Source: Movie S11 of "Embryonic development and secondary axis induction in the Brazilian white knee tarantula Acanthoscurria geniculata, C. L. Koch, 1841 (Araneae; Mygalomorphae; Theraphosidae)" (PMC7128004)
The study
The author describes the development of this mygalomorph spider from egg to young spider, using live time-lapse recording and fixed, stained embryos, and tests tissue grafting and bead insertion in early embryos.

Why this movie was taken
It is part of the basic description of normal development and covers the end of the egg stage, about 25 days after egg lay at 25 °C. Several whole eggs, apparently unmanipulated, are seen in one panel in reflected light; there is no fluorescent marker. The caption does not name the species; the text cites the movie for A. geniculata. Whitish, granular material on the egg surface is described in the paper as chorion, lying on the vitelline membrane. The bright rings are probably reflections of the lamp. The printed clock runs from 0 to 499 min, about 1 min per frame. No scale bar is shown.

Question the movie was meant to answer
What do the eggs and the animals inside them do over these roughly eight hours, when, and how fast?

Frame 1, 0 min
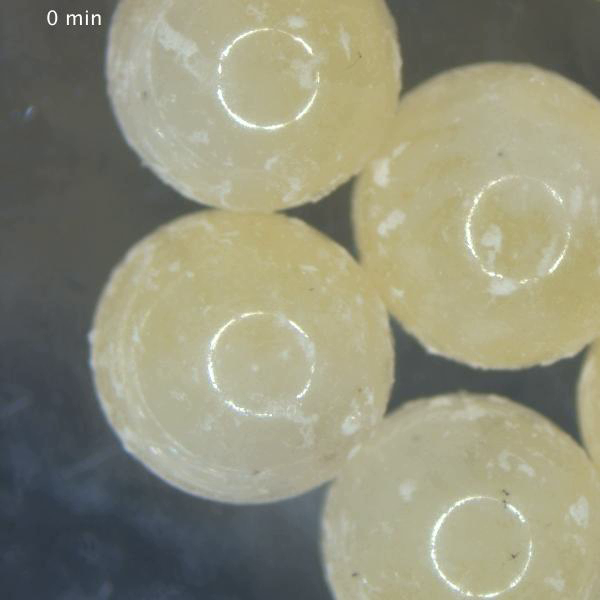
Each sphere is a whole tarantula egg near the end of its egg stage, and it should hold an embryo about to hatch as a postembryo, a soft stage that still lives on yolk and is not yet a walking, feeding spiderling. The outer wall is the vitelline membrane, with flakes of chorion stuck to it. Inside, by this age, spider embryos generally have legs folded against the underside, a cuticle of their own and a large yolk supply in the opisthosoma.

In other spiders, hatching combines force and weakening of the shell: muscles and body fluid pressure swell the prosoma and legs against the membrane, while small egg teeth at the pedipalp bases, perhaps helped by enzymes, start a tear. The membrane then slips back over the body. In this species the egg teeth, and later the tips of the chelicerae, darken days before hatching (Movie S10 of the same paper), so small dark marks inside these eggs could be such structures. The movie can test when the membrane gives way here, where, how quickly, and whether siblings do it together.

At the start every egg in view is closed. The membranes are taut and nearly spherical, with no tear, and no appendage pushes the outline outward. The paler and yellower zones within the eggs probably reflect embryonic tissue against yolk, but I cannot resolve legs or body regions. One still frame cannot show whether the animals are moving.

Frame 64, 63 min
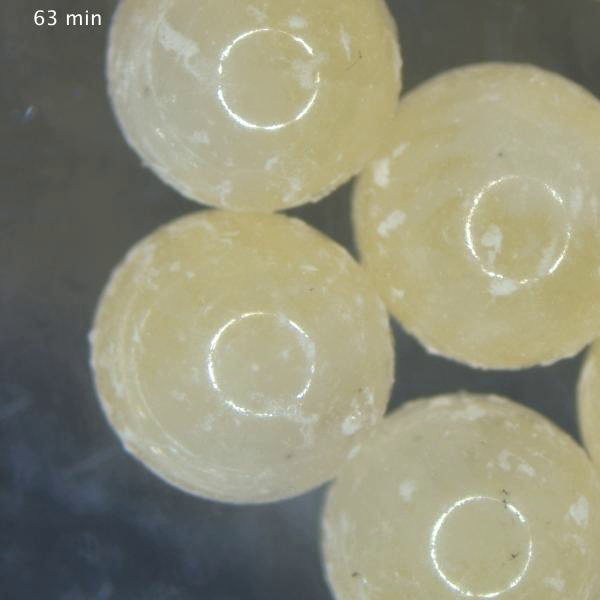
The animal in the lower-left egg is probably starting to turn inside its closed shell. A small dark mark near that egg's lower rim barely shifts over the first 40 minutes or so, then moves faster over the last 10 to 20, ending about an eighth of an egg diameter away, an arc of some 25 to 30° around the egg's centre. A fainter brownish patch ahead of it, toward the neighbouring egg, moves the same way at the same time, until it reaches a chorion flake at about 60 min and is partly hidden. The flakes themselves hold their places, so the membrane has not turned.

Two separate marks moving in step under fixed flakes fit parts of one body shifting beneath the membrane, as muscles or body fluid pressure begin to work. Darkened egg teeth or cheliceral tips are good candidates, since both are pigmented by this age in this species, but I cannot identify them here.

The other embryos show at most slight shifts. All membranes remain round and untorn, so any force has not yet broken or visibly deformed a shell, and siblings may not be in step.

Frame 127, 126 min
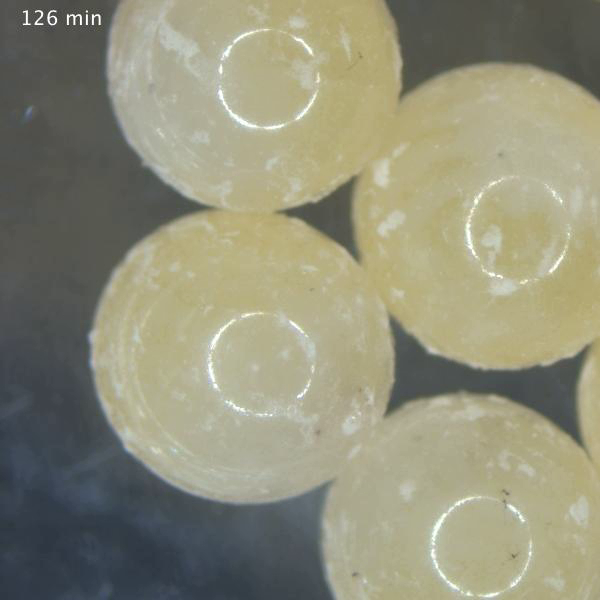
The animal in the lower-left egg keeps turning inside its closed membrane, in slow drift followed by a quicker move. The dark mark creeps only slightly for about 40 minutes, then travels most of its path in the last 10 to 20, ending roughly an eighth of an egg diameter away, close to a chorion patch that has not moved. This adds another 25 to 30° in the same direction. The fainter second mark is mostly hidden by flakes, then shows again nearer the egg's edge in the last few minutes, still ahead of the first. Stationary flakes around two travelling marks favour pigmented body parts sliding under the shell over particles on it. The pale zone of this egg also reaches a little farther into the yellow yolk-rich area, which fits a body shifting against its shell.

In the upper egg a small mark shifts slightly between stationary flakes, so that animal may also be moving, but far less. The other siblings show no clear movement. Every membrane is still round and untorn, so hatching has not begun visibly.

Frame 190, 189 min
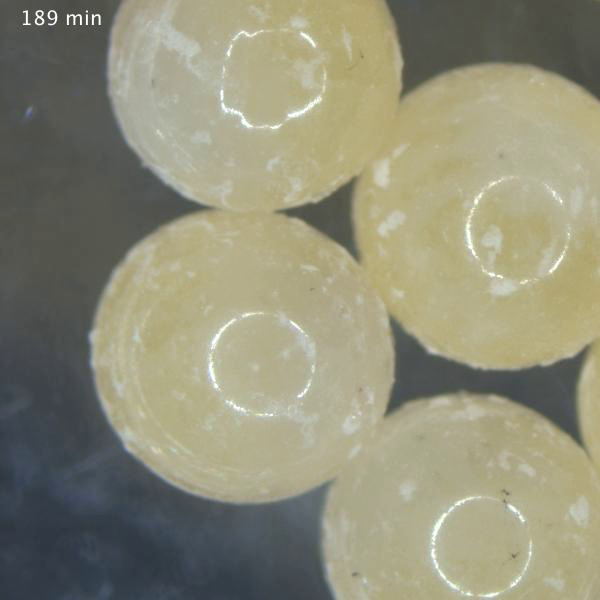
The animal in the lower-left egg is turning inside its stationary membrane. The dark mark sweeps from the side facing the lowest egg toward the upper-right egg, about 65° around the egg's centre in an hour, with some two thirds of that in the first 30 minutes. It also drifts outward, from a little over half the egg's radius to nearly nine tenths, so the turn's axis is tilted to our line of view. The second mark travels ahead of it, and the yolk-rich zone spreads round the same way by a smaller amount, while the chorion flakes hold still. This makes a surface mite or loose particle unlikely, and the earlier mark shifts were probably the start of the same turn. Muscle contractions or limbs pushing against the shell probably drive it; a loosened membrane may help.

In the upper egg, the membrane stops being smoothly curved from about 140 to 145 min: the lamp's reflection becomes lobed and stays so, though the outline remains round. Limbs pressing from beneath or a slackening membrane could explain this. Its siblings' membranes stay smooth, and none has torn, so the animals are out of step.

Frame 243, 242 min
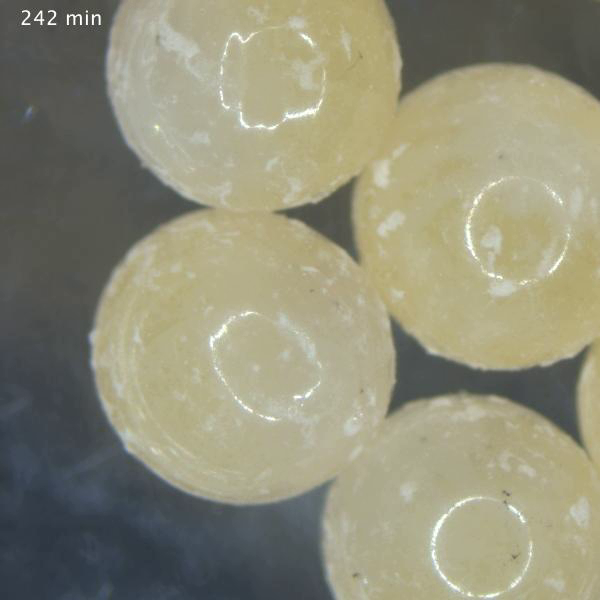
The membrane of the lower-left egg is now losing its spherical shape, about an hour after its upper neighbour did. Its lamp reflection stays circular until roughly 205 min, then stretches steadily into an oval, so the membrane has become flatter along the oval's long axis and more tightly curved across it. The turning has largely stopped, with the dark mark and the yolk-rich zone staying nearly in place. The animal is probably now changing shape or pressing a body region or bundled legs outward, though membrane slackening or uneven tension would look similar.

The animal in the upper egg now moves clearly under its own membrane. Its dark mark slides along the flank between fixed flakes by about a seventh of an egg diameter, in two quick spells at about 204 to 214 and 233 to 240 min, and comes to rest beside the large chorion flake. Deformation deepens at the same time, mainly in the last 20 minutes. Sharp steps break the reflection at opposite ends of a faint straight line, suggesting the membrane is draping over ridges and grooves, perhaps adjacent legs.

The other two membranes stay smooth. No tear is visible, so deformation precedes any rupture and spreads egg by egg.

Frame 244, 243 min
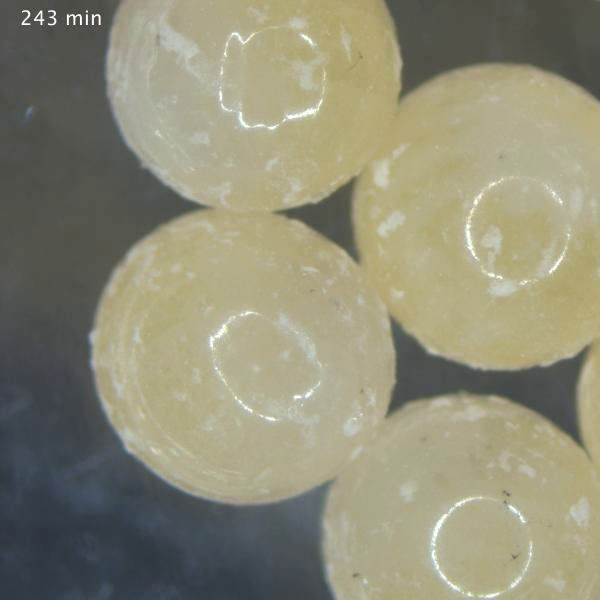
None of the animals visibly moves or changes its shell in this single minute. The upper egg's membrane keeps the same stepped, lobed contour, and the lower-left egg's membrane keeps its oval curvature. The dark mark inside the lower-left egg also stays in place against the chorion flakes. The small glint that dims on the upper egg's flank is no more than flicker.

The deformation is therefore held from one minute to the next rather than appearing and vanishing like a twitch. That fits sustained pressure from a body or folded legs, or a membrane that has slackened and settled over them. It argues against vigorous kicking at this moment, although a brief twitch between frames would be missed. The other two eggs remain smoothly curved, and no membrane has visibly torn.

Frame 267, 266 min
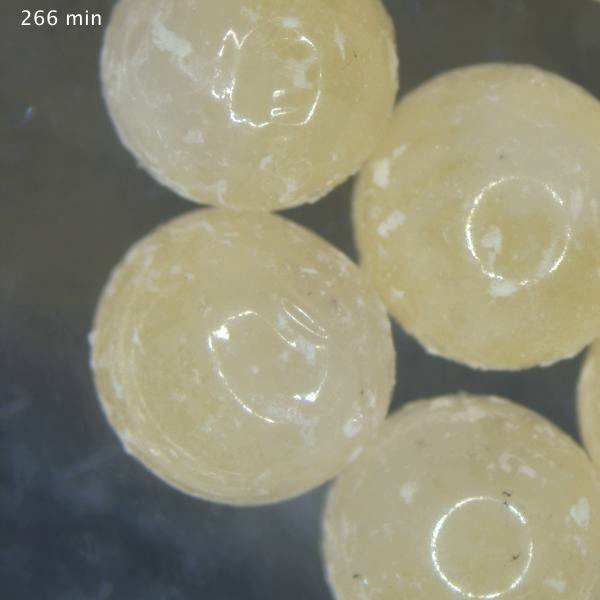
The membranes of the two active eggs are now creasing, a step beyond the broad bulging seen before. In the lower-left egg, narrow parallel glints appear from about 258 min on the side facing the upper-right egg. By 266 min they have lengthened into a small set running roughly along the oval's long axis. Fine, parallel creases suggest that the membrane is slack across them, perhaps because the spiderling pulls or pushes it along one axis; edges of folded legs beneath could look similar. The dark mark stays put, so the animal has not resumed turning.

In the upper egg, the stepped contour briefly slants near 254 min, then returns, probably as a body part presses and relaxes. Short extra ridges then appear and multiply from 258 min. The whole egg also shifts slightly away from its upper-right neighbour, as movement inside could cause.

The other two eggs remain smooth, and no tear is visible.

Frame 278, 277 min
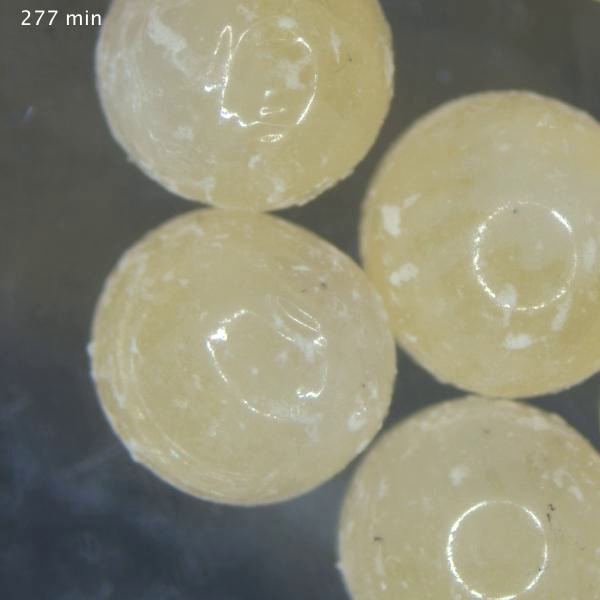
The eggs now move as whole bodies, which suggests that at least one animal is making stronger movements. The upper-right egg shifts a little by 268 min, then slides and rolls toward the lowest egg mainly between 270 and 272 min, stopping against it. Its chorion flakes and internal pale zone travel together, by more than the egg itself, so shell and animal roll as one, unlike the earlier turning inside a fixed membrane. The lowest egg is pushed aside and turns in the same step.

The roll could come from an animal shifting its weight inside the upper-right egg, or from a push by the egg at the edge of view, which is displaced at the same time. Both rolled membranes remain smooth.

The animal in the lower-left egg has started to turn again after a rest of more than an hour. Its dark mark, still since before 243 min, slides past fixed flakes beside the creases toward the upper egg, about 10° around the egg's centre, mostly after 270 min. The direction is the same as before, so the rest was a pause. Both deformed eggs keep their creases, and the upper egg's ridges rearrange and extend, probably over shifting limbs. No tear is visible.

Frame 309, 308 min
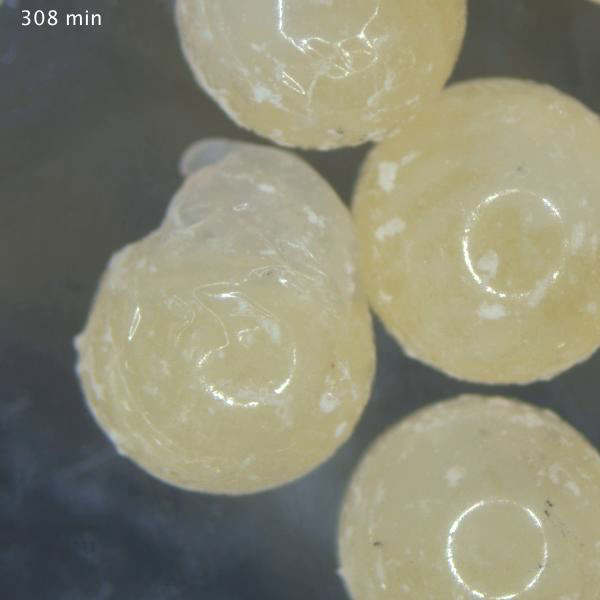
The animal in the lower-left egg is now emerging, probably prosoma and legs first. Before the break it finishes its turn: the dark mark slides on past stationary flakes, about 40° more between 277 and 301 min, and reaches the egg's edge facing the upper egg. Through 306 min the shell keeps its rounded outline while its creases rearrange. At 307 min a pale lobe bulges out on the side the mark has just reached, and by 308 min it has swollen far beyond the old outline, with a smooth, translucent tip, perhaps a chelicera, leg or pedipalp. The break-out therefore takes about two minutes. The yolk-rich rear, probably the opisthosoma, stays behind as a rounded mass.

If the mark is an egg tooth, the turn carried it to the region that opens; the movie cannot show that it cut the membrane. Flakes still lie on the lobe and crumpled folds cross its base, so membrane probably still drapes much of the animal. The bare tip suggests a tear, but I cannot see its edge. A slow build-up and abrupt release fit body fluid pressure forcing a weakened shell.

The swelling probably shoved the upper egg aside. That egg deformed first yet remains closed, so deformation order did not predict opening order. The other two membranes stay smooth.

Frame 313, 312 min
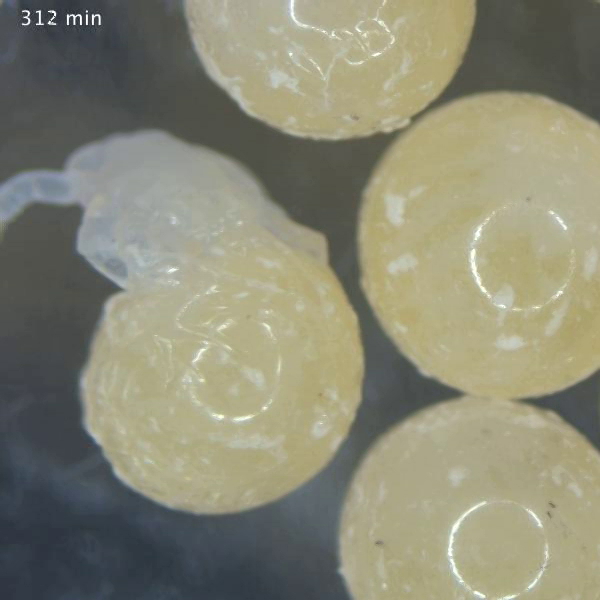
The spiderling is working its front end free, and its prosoma and appendages are unfolding while the shell slips backward. At 309 min the pale lobe lengthens against the upper egg and segmented limbs show at its side. By 310 min a jointed appendage, a leg or pedipalp, hangs free; it then lifts and stretches away from the body through 312 min. Other limbs stay folded against the prosoma. Spiders generally extend major leg joints with haemolymph pressure and flex them with muscle, so the same pressure probably helps here.

A chorion flake on the lobe moves back toward the yolk-rich rear as the front advances, supporting a membrane being pulled off the prosoma. Flakes and folds still cover the rear, so the opisthosoma remains wrapped. The angular translucent point that appears on the opposite flank could be a bent leg joint or loose membrane edge.

The body swings away from the upper-right egg, which settles against the lowest egg. All three siblings remain closed.

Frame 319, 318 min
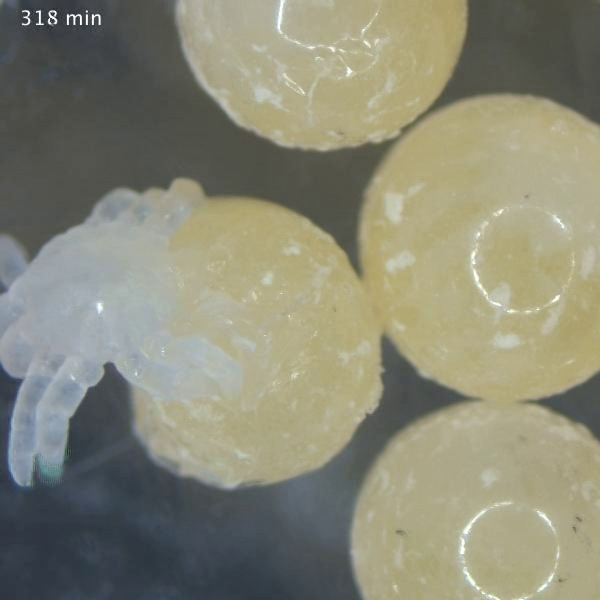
The spiderling has freed its prosoma and several legs, and the shell is now sliding back over the opisthosoma. The main leg release is abrupt: at 313 min the limbs on the near flank are still folded, but by 314 min a jointed leg hangs clear and another is partly extended beside it. Haemolymph pressure probably straightens them once the membrane stops confining them. Limbs also unfold on the opposite flank, so the angular point I noted there was more likely a bent leg joint than membrane.

The body then pivots, most strongly from 317 to 318 min, bringing the prosoma's broad back into view. Part of the opisthosoma next to it now looks smooth and free of chorion flakes, as expected where membrane has been stripped off. Flakes and crumpled folds remain farther back, and the rearmost near-side legs still lie against them, perhaps with their tips caught. The yolk-filled opisthosoma is the widest part left to free.

The three siblings remain closed, although the upper egg's ridges rearrange again.

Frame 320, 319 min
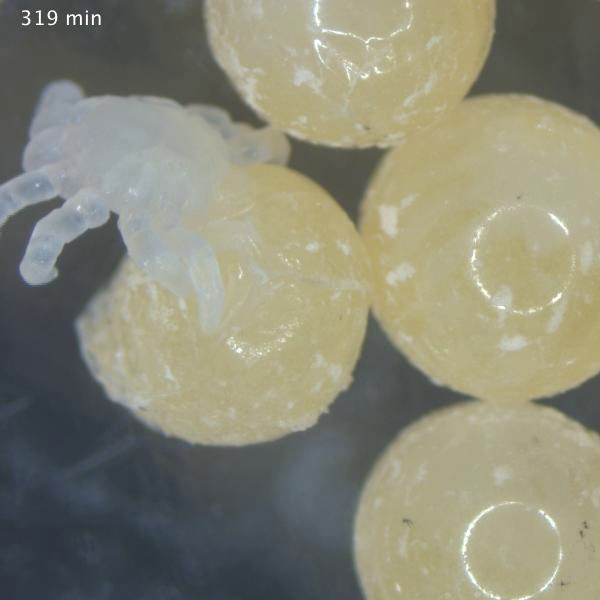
The spiderling swings its whole body within this minute, probably by pushing its freed legs against the dish or its neighbours. The prosoma turns clockwise by roughly 45° around the opisthosoma, and two chorion flakes on the rear appear to turn by a similar angle. The remaining shell is therefore mostly carried with the animal, and this step strips off little new membrane. The two near-side free legs swing largely with the body, but one now bends more strongly along its length, probably by muscle flexion working against haemolymph pressure.

The rearmost near-side leg still lies back over the opisthosoma, now with a clearer tapering end, so it may be working loose. Folds and a thin ridge cross the rear behind it, and a translucent corner stands out on its flank, probably bunched membrane.

Limbs on the far side now reach the upper egg, which has shifted against the upper-right egg with its ridges intact, so a shove is likely. The siblings remain closed.

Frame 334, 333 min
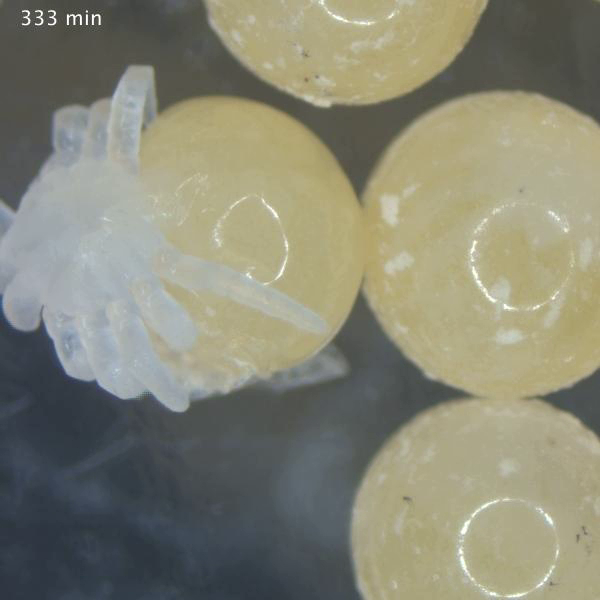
The spiderling has stripped the shell from most of its opisthosoma, about 20 minutes after its front end broke out. The flaked, crumpled membrane gives way to smooth surface between 319 and 324 min. By 326–328 min the exposed opisthosoma is taut and glossy, probably bare cuticle over yolk, with shell remnants only around its rear edge. The slipping probably combines leg and body movements with recoil of the slack membrane past the widest part.

The rearmost near-side leg, folded over the opisthosoma at 319 min, is straight by 324 min, so its tip was not permanently trapped. Haemolymph pressure probably extends it.

A loose translucent flap trails from the rear by 331 min. By 333 min the body has swung and partly rolled, leaving flaked membrane bunched beneath it, so I cannot tell whether the shell is fully detached.

The upper egg is displaced and rolled in that same step, probably shoved. Its smooth arc of reflection likely shows a different face, so its ridges need not have relaxed. No sibling shows a tear.

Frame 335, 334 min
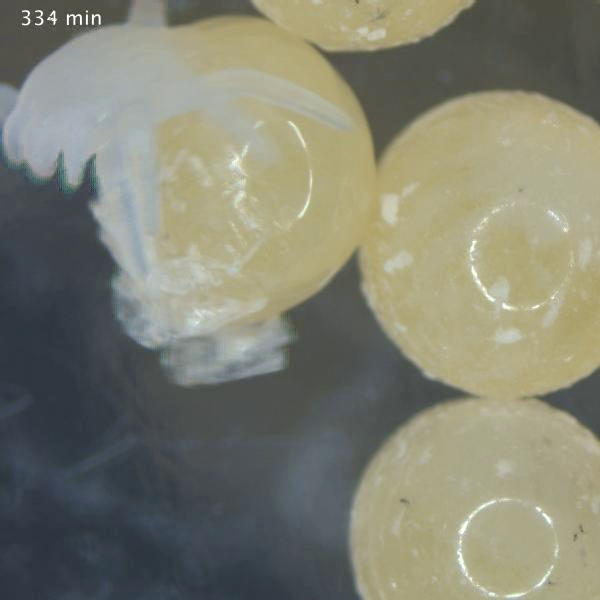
The spiderling has heaved itself over and still drags the shell, which answers the question left open a minute ago. The prosoma swings clockwise by roughly 30° around the opisthosoma, while the whole animal shifts toward the upper egg by about a quarter of the opisthosoma's width. The shell turns with it, so it still clings to the body or is held by trapped limbs. The shell now stands out beside the rear as a crumpled, folded mass of membrane.

Two near-side legs reach straight down to this mass. They may be pushing it away, or their tips may still be caught in it; the blur of fast movement hides the contact. Another leg stays stretched back over the opisthosoma. Flakes and fine creases on the newly visible flank could be adhering membrane or wrinkled cuticle, so this side may be less completely bare than the glossy side.

The upper egg moves away and rolls, most simply because the spiderling shoves it. The other two siblings hardly move, and no sibling shows a tear.

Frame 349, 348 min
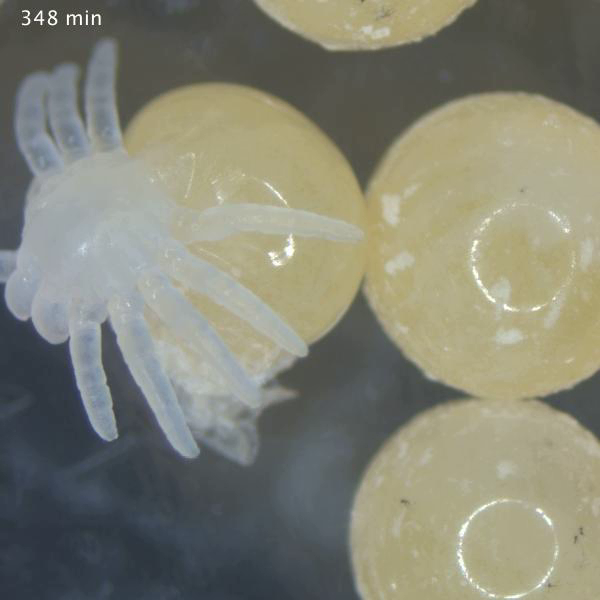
The hatchling is exercising its freed limbs in repeated strokes while the shell still clings to its rear. The legs that reached to the crumpled membrane at 334 min have lifted off it by 336 min, so their tips were not firmly caught. They extend again by 341 min, fold sharply at 343 min, then straighten and splay by 346–348 min. Muscles probably flex the joints and haemolymph pressure re-extends them, as in other spiders (PMC7927609).

By 348 min five near-side appendages fan out, probably a shorter pedipalp and four legs, with two blunt lobes in front that are probably the chelicerae. The limbs are translucent and show no hairs at this magnification. This fits a soft postembryo: in the house spider, sensory hairs appear only about 1.5 days after hatching and the leg joints are still incomplete (PMC11224297), though finer bristles could go unseen here.

The prosoma swings counterclockwise between 341 and 343 min, partly returns, then swings again. The membrane moves with the opisthosoma and shows little further stripping, so these strokes are not yet shedding it; adhesion or a snag probably holds it.

The siblings stay closed and nearly still, even without visible contact from the hatchling on the upper egg.

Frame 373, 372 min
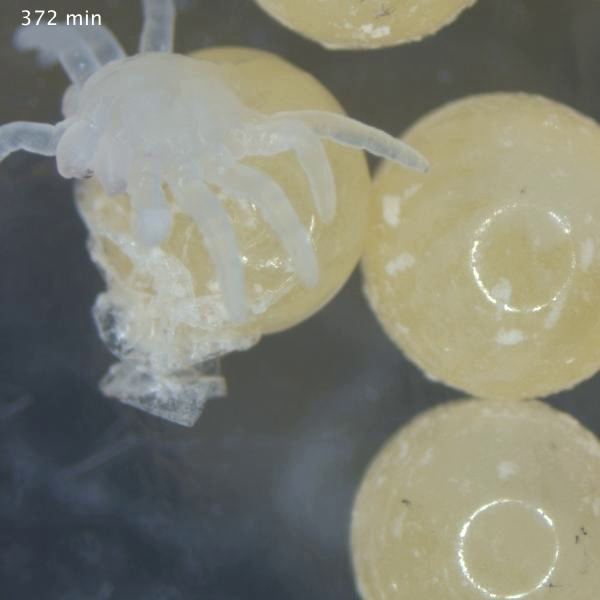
The hatchling is still working against a shell it cannot shake off. By 352 min it gathers its near-side legs into a bundle pointing back over the crumpled membrane, while another leg is sharply folded. The bundle partly spreads by 356 min and regroups by 360 min. Such grouped strokes could push at the membrane, but I cannot show that the tips grip it.

Between 360 and 368 min the prosoma swings clockwise by about 45° and the legs curl over the opisthosoma, then partly re-extend. The shell turns less and now appears as a long, twisted strip reaching forward along the opisthosoma's flank toward the leg bases. It is therefore probably held along the underside, not only at the rear; whether more has been stripped or merely exposed is unclear.

The swing brings the chelicerae into side view, and from about 365 min a small dark, jagged patch shows at the inner tip of one of them. This fits the pigmented false pincer that the chelicerae of this species form before hatching (Movie S10 of the same paper). It is one candidate for a dark mark seen through the closed shell; the egg teeth at the pedipalp bases are another, but I cannot make them out here.

The siblings stay closed and still.

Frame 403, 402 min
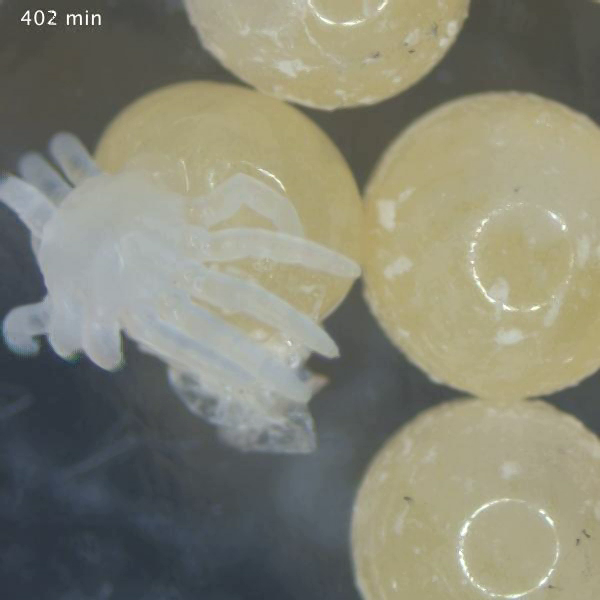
The hatchling is swinging its front end back the other way and still carries the shell. Its prosoma turns counterclockwise around the opisthosoma by roughly 60°, quite steadily to 382 min, hardly at all to 392 min, then faster to 402 min. The opisthosoma and crumpled membrane turn too, but less, so the movement is probably part bending at the narrow waist and part rolling or dragging of the rear. No clearly new surface is stripped, which again points to adhesion or a snag beneath the body.

The near-side limbs stay extended and splayed through the pause. By 402 min they gather backward over the opisthosoma and membrane, while the rearmost leg, straight since 382 min, folds sharply. This repeats the earlier bundling, so it may be a recurring shedding stroke, though I see no firm grip.

The upper egg follows back toward the hatchling from about 387 min and rolls. Far-side legs or the dish's slope could move it, as could its own spiderling; fine lines on its newly visible face might be creases. No sibling has torn.

